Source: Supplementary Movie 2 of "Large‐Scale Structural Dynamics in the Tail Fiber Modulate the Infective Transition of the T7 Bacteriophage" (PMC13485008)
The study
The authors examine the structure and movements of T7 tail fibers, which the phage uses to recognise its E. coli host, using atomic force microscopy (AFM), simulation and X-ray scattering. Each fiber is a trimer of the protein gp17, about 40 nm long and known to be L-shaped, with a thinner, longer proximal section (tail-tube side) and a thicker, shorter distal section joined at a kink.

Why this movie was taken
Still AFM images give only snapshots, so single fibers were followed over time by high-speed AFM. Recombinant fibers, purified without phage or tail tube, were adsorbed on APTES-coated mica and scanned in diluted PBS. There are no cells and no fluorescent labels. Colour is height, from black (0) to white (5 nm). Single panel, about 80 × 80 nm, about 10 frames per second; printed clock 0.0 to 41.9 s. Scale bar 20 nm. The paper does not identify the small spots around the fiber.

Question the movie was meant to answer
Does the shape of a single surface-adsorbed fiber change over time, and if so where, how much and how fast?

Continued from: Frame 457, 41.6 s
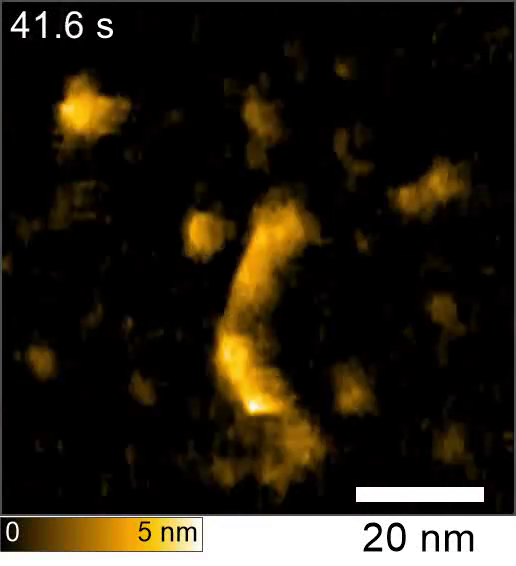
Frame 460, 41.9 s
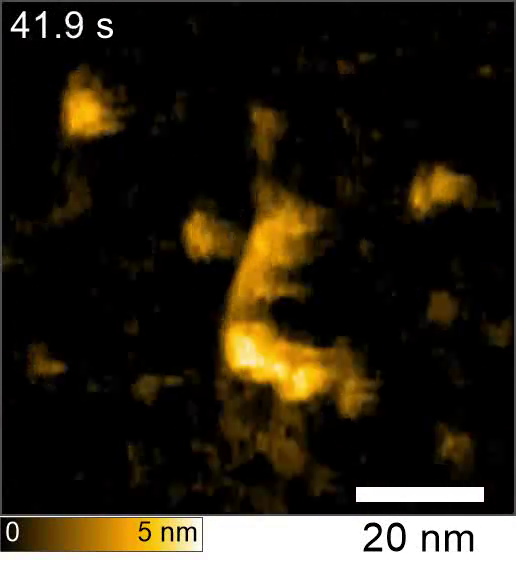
The fiber closes its hinge again, so the wide bend was a brief excursion. The distal section still points away from the arm at 41.8 s, at roughly 135° though its outer half is offset by motion during the scan. Seeing the opening in a second scan makes it more credible. By 41.9 s the section has swung back some 35° toward the arm, to about 100°, within one scan. The arm barely turns and the kink moves by only a couple of nanometres, so flexing centres on the kink. Two main high domains again lie about 10 nm apart, consistent with a folded unit.

The distal tip has regained its neighbouring adsorbate, which stayed in place. The low patch beneath persists with the section fully visible, so at least part of it is probably loose adsorbate or poor tip tracking.

Over 42 s this fiber keeps returning to roughly 95–110°, with fast excursions to about 80–90° and 120–135° and one shortened, nearly straight scan at 6.8 s. That suggests a soft, biased hinge. On a phage, such bending could help the fiber tips reach receptors, but this movie does not test that.

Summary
The gp17 trimer behaves as two folded sections joined by a soft, biased hinge. Thermal motion probably bends it, weak APTES contacts restrain it, and the scanning tip may nudge it. The fiber starts as a steady L somewhat wider than a right angle (0.0–2.7 s). Within one scan, at 2.9 s, it folds to about 80–90° as the arm swings 30° and the kink shifts about 9 nm. From 3.3 to 5.9 s its distal section flaps between about 90° and 120°, the most mobile spell of the movie. The arm then swings back in two lasting steps, at 6.0 and 10.7 s, recovering only about half of its swing, so posture on the surface changes in jumps and does not fully reset. From 10.7 s the hinge mostly fluctuates around 95–110°, with a tighter fold at 13.8 s and an opening to about 130–135° at 41.6–41.8 s. At 22.3 s the L reorients with little bending, so surface slip and flexing are separate motions. The distal section is repeatedly caught swung outward or in pieces for one scan (6.8, 8.4, 11.9, 23.1, 32.5, 33.7 s) and returns with its high domains, which argues against unfolding. By 41.9 s the angle is near 100°, the overall architecture intact.

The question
Yes, the shape changes. Bending centres on the kink, perhaps extending into the arm's inner stretch. The angle is usually about 95–110°, with excursions to about 80–90° (2.9, 13.8 s), 120–125° (3.8, 5.6 s) and 130–135° (41.6–41.8 s); a shortened, nearly straight shape at 6.8 s is less certain. Another fiber in this study straightens fully and briefly, so such excursions are plausible. Swings of 20–35° occur between successive scans, about 0.14 s apart, so true rates may be faster. The best evidence is 2.7–5.8 s and 41.5–41.9 s, when one section turns far more than the other while nearby adsorbates stay put. The movie answers clearly whether and where, but only partly how much and how fast: it follows one fiber, angles carry an uncertainty of 5–10°, drift skews some scans (27.5 s), mid-scan jumps blur others (7.8, 32.5 s), and surface and tip effects are not separated from intrinsic flexibility.

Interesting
1. The arm stands only about 2 nm high for several nanometres beside the kink in essentially every scan, against about 3.5 nm at its outer end, and often curves there (24.4, 41.9 s). A slender stretch may spread the bend beyond a point hinge. Confidence is high that it is slim, low to moderate that it is softer. Curvature analysis across many fibers, scanned in two directions, and mutants stiffened there would test it.

2. The two high distal domains trade prominence (35.2 versus 38.8 s) while the section stays folded. The changes are nearly independent from one scan to the next, so they reflect either fast small rolls about the long axis or uneven tip tracking, not a slow roll. Confidence in rolling is low. Site-specific tags on the distal domains or simulated AFM images of rolled models would test it.

3. Hinge mobility tracks contact with one stationary adsorbate. While the distal tip stands clear of it (2.9–5.9 s) the angle spreads about three to four times more widely than after 10.7 s, when they touch in over 90% of scans; the widest late opening coincides with a release (41.6 s). Weak contacts may hold the hinge near its usual bend. Confidence is low to moderate, since swinging away itself opens the gap and the arm's posture changed too. Comparing hinge angles on bare and LPS-coated surfaces, at several scan forces, would test it.

